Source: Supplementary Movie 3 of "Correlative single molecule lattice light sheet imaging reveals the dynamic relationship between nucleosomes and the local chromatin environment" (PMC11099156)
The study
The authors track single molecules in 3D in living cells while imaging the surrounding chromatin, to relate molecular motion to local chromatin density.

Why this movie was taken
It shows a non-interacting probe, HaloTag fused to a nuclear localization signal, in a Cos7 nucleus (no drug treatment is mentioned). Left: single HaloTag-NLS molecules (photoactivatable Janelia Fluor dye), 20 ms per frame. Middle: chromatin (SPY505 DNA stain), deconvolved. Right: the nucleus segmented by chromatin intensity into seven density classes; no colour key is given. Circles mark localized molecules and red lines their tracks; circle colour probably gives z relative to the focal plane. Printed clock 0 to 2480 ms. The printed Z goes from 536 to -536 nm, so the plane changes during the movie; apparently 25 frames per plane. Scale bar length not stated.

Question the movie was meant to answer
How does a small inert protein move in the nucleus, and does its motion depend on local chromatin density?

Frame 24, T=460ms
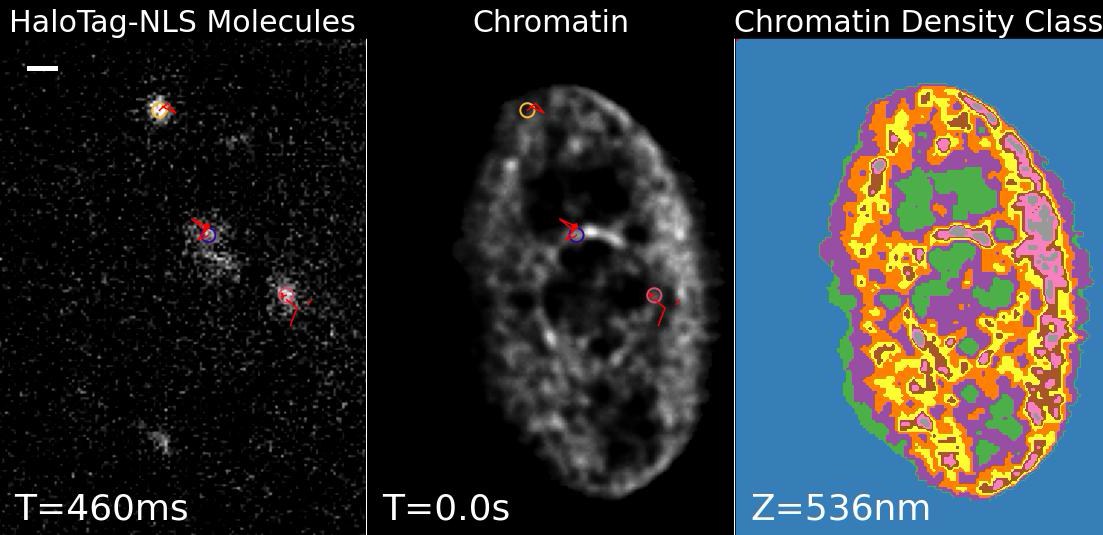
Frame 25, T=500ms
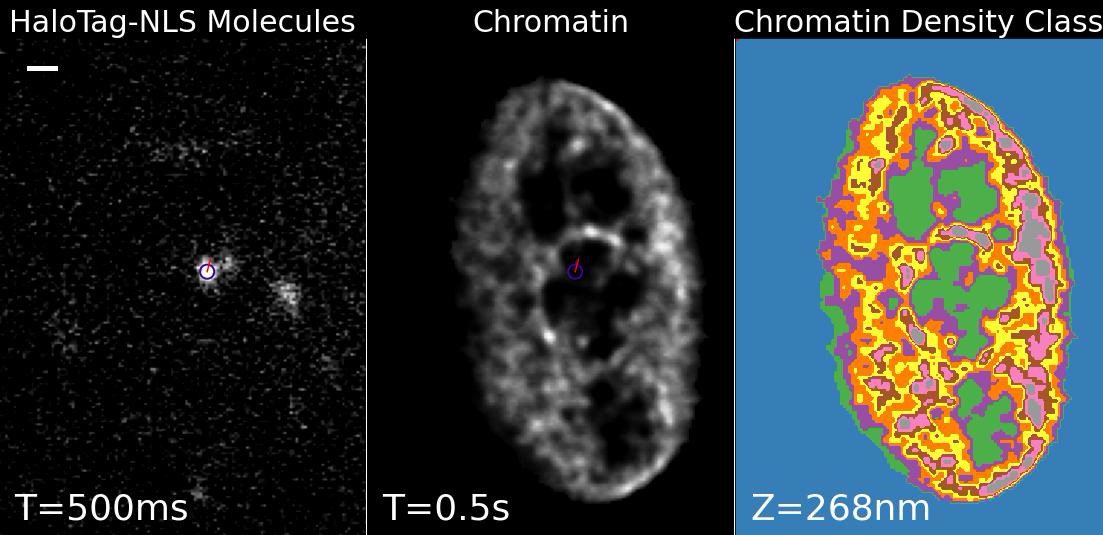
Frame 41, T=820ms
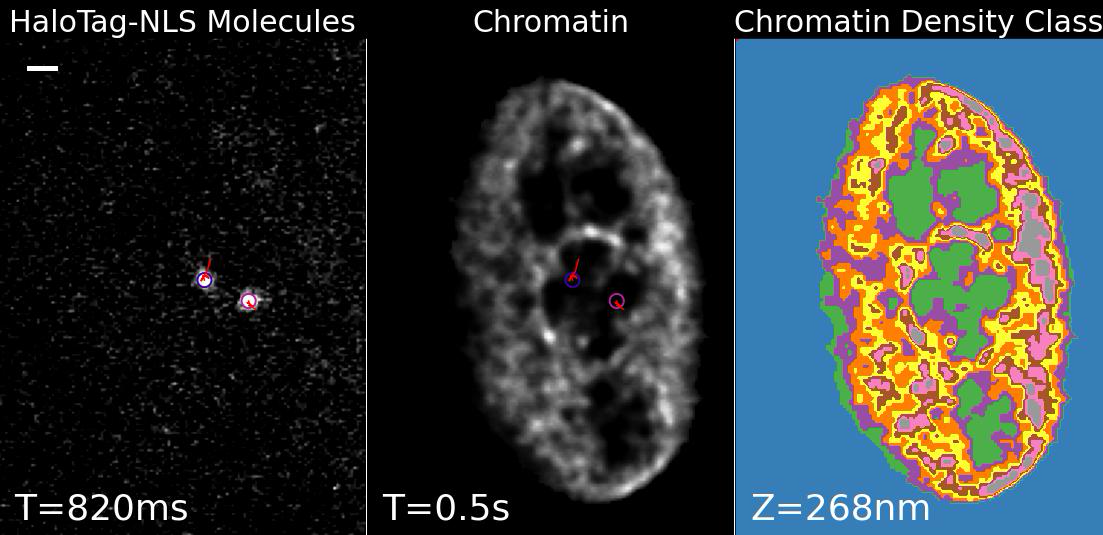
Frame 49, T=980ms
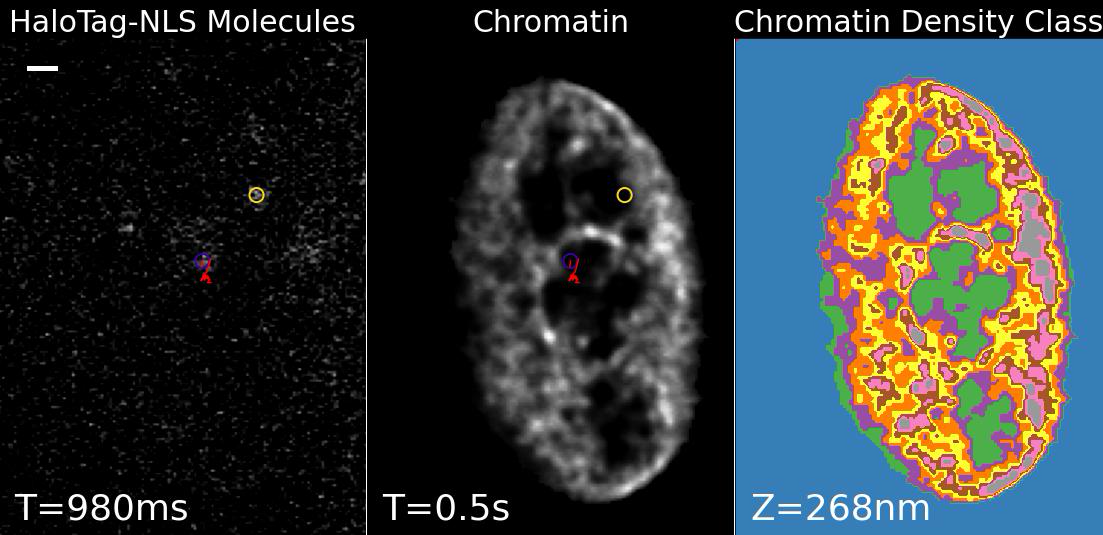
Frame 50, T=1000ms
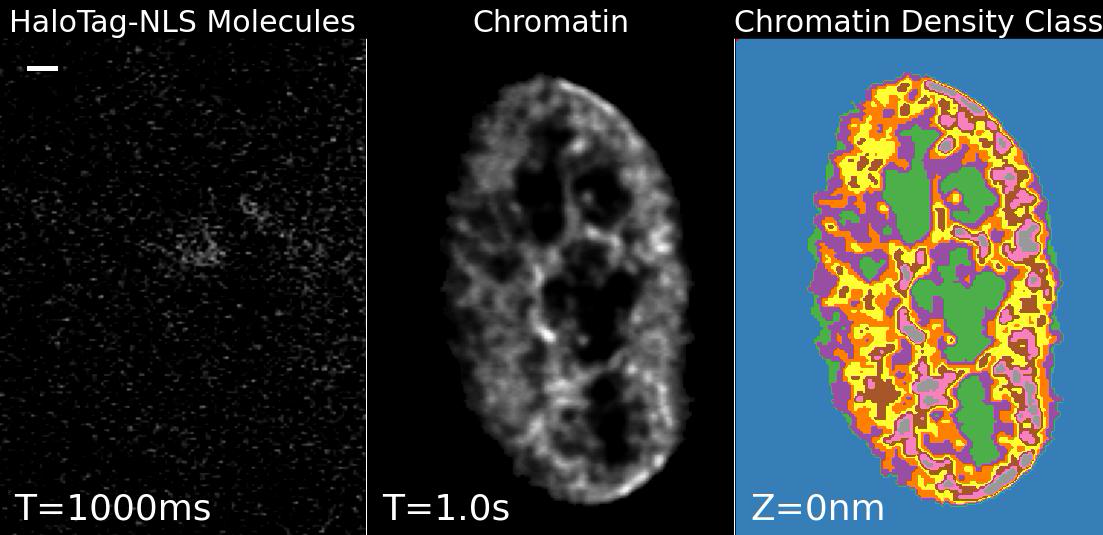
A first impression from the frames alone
Two inert HaloTag-NLS probes stay nearly fixed in the same DNA-poor cavity for about 400 ms. Seen: one probe from 500 ms and a second from 540 ms keep their places inside the cavity until about 920-940 ms, scattering little. They are lost one after the other while still bright. Established knowledge: a free protein of this size should leave the focus within a frame or so. Inference: transient binding or trapping, perhaps of the basic NLS to nucleolar RNA or protein. Two at once in one compartment makes a site-rich compartment plausible. Dye sticking or tracking bias toward slow molecules remain possible.

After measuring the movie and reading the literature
A few "inert" nuclear probes briefly stand still
In one nucleus, seven molecules of a supposedly inert nuclear protein stay almost still for about 0.2 to 0.5 seconds; three are in or at the edge of one DNA-poor hole and four are in chromatin, so a special nucleolar trap is not shown.

A free protein the size of HaloTag should move several hundred nanometres in the 20 ms between frames. The first reader saw two molecules that did not. They are there. A bright spot sits at one place in the central DNA-poor cavity from 500 to 920 ms and another, 2 um away, from 540 to 940 ms. Their rms radii are about 128 and 113 nm. At 1.7 um2/s, within the paper's ensemble values, a 20-frame path has a radius near 0.6 um, and none of 20,000 simulated paths at 0.5 um2/s or faster was as compact. Scrambled positions give 0.085 such stays per movie, against seven seen. The two do not move together, so drift is not the cause. A third molecule, missed by the reader, stayed ten frames at the edge of the same cavity and vanished in one step.

Is the cavity special? The tests that would decide it, marked nucleoli, HaloTag without NLS, and dye in cells lacking HaloTag, cannot be run here. No other movie shows this probe, so everything rests on one nucleus. Three of seven stays are in or at the cavity and four are in chromatin, including the tightest, rms 51 nm for the last 25 frames. The lowest-density class holds 4 of 114 localizations in the last slice.

Some measurements go the other way. In this one slice three of four stays are in the cavity, about a 0.02 chance by a hand estimate on a window chosen after the fact. Over the whole movie the chance is 0.12, or 0.37 if the edge molecule is left out. A looser limit adds a stay close to the cavity. Two of the three cavity molecules also wander more than most H2B nucleosomes: MSD at 160 ms 0.043 and 0.021 against a median of 0.008 and a 90th percentile of 0.018 um2, with an uncalibrated scale in the H2B movie. Fig. 4H plots a slightly lower diffusion coefficient in interior class 1.

The economical reading remains a small immobile minority, bound protein or stuck dye, over-represented because slow molecules are sharp, in focus and linkable. Spot-On, the nearest paper opened, finds the same kind of probe overwhelmingly unbound and warns that blur doubles its apparent bound fraction. Slower GFP diffusion in nucleoli is also published. The source paper pools the probe into class averages and says it did not delineate nucleoli. Actinomycin D slows the probe in every plotted class, which does not look like release.

Seen: the stays and their places. Untested: what holds the molecules, and whether the cavity is a nucleolus.

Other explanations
Probabilities are exclusive and sum to 100 with the best explanation.
1. Nucleolus-specific transient binding of the basic NLS, about 20%. For: the points listed against the best explanation; interior class 1 has the lowest-looking median D for the probe in Fig. 4H (read by eye). Against: 4 of 7 stays in chromatin; class 1 low in the last slice; nucleolus not marked; actinomycin D lowers D in every plotted class (Supp. Fig. 15E), not a release, though it is no clean RNA polymerase I test.
2. Caging or high viscosity in the cavity, about 8%. For: GFP is slower in the nucleolus. Against: compactness needs D near 0.05-0.1 um2/s, and a class-1 track (192,301), frames 59-67, moves with 234 nm median steps.
3. Molecules tied to chromatin just above or below the cavity, about 5%. Not excluded: no calibrated z could be recovered from circle colour.
4. Chance sequence of different molecules, drift or repeated frames, about 2%. Against: shuffle null 0.085 per movie, motion not common-mode, no repeated frames.
Stuck dye sits inside the best explanation: nothing here separates it from bound protein. No HaloTag-free dye control was seen in the passages read, and dye-driven immobile molecules are a known artefact (abstract only).

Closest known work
Nearest opened: PMC5809147 (Spot-On; passages). Same: Halo-NLS with PA-JF dyes is overwhelmingly, not wholly, free in fits, and blur inflates its bound fraction. Differs: whole-nucleus fit, no nucleolus, no individual stays.
PMC6053083 (local RICS; passages): GFP diffuses more slowly and heterogeneously in the nucleolus. Differs: ensemble at 500 nm, not stays.
Not opened, abstract only: PMC4786410 (R-rich motifs of nucleolar signals bind NPM1; not a minimal NLS on HaloTag), PMC3774629 (nonspecific dye binding gives immobile molecules), PMC8942980 (tracking in nucleolar work, different question).
Left as new: only individual 0.2-0.4 s stays of HaloTag-NLS in a DNA-poor cavity, 3 molecules in 1 nucleus, cause untested. Older streptavidin and ovalbumin single-molecule studies in nucleoli that I recall were not found by search and are a lead only.

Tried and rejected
Masked Gaussian spot fitting: 13 long tracks against a null of 7.48, but mostly the scale bar, and it lost real stays where overlay covers the centre. Replaced by detecting the authors' coloured circles, with raw crops and aperture traces. Circle colours did not invert to a colour scale (residual about 45-75 RGB units in most cases), so no z is claimed. The method finds immobile molecules: up to 119 localizations in Movie 2, whose pixel size is assumed equal, not calibrated, so the H2B comparison is soft. My 20 px linking is not the authors' and track numbers are not theirs. Enrichment of localizations in class 1 was rejected because the stays themselves make it. Dwell times are lower bounds: bleaching and dissociation look the same.

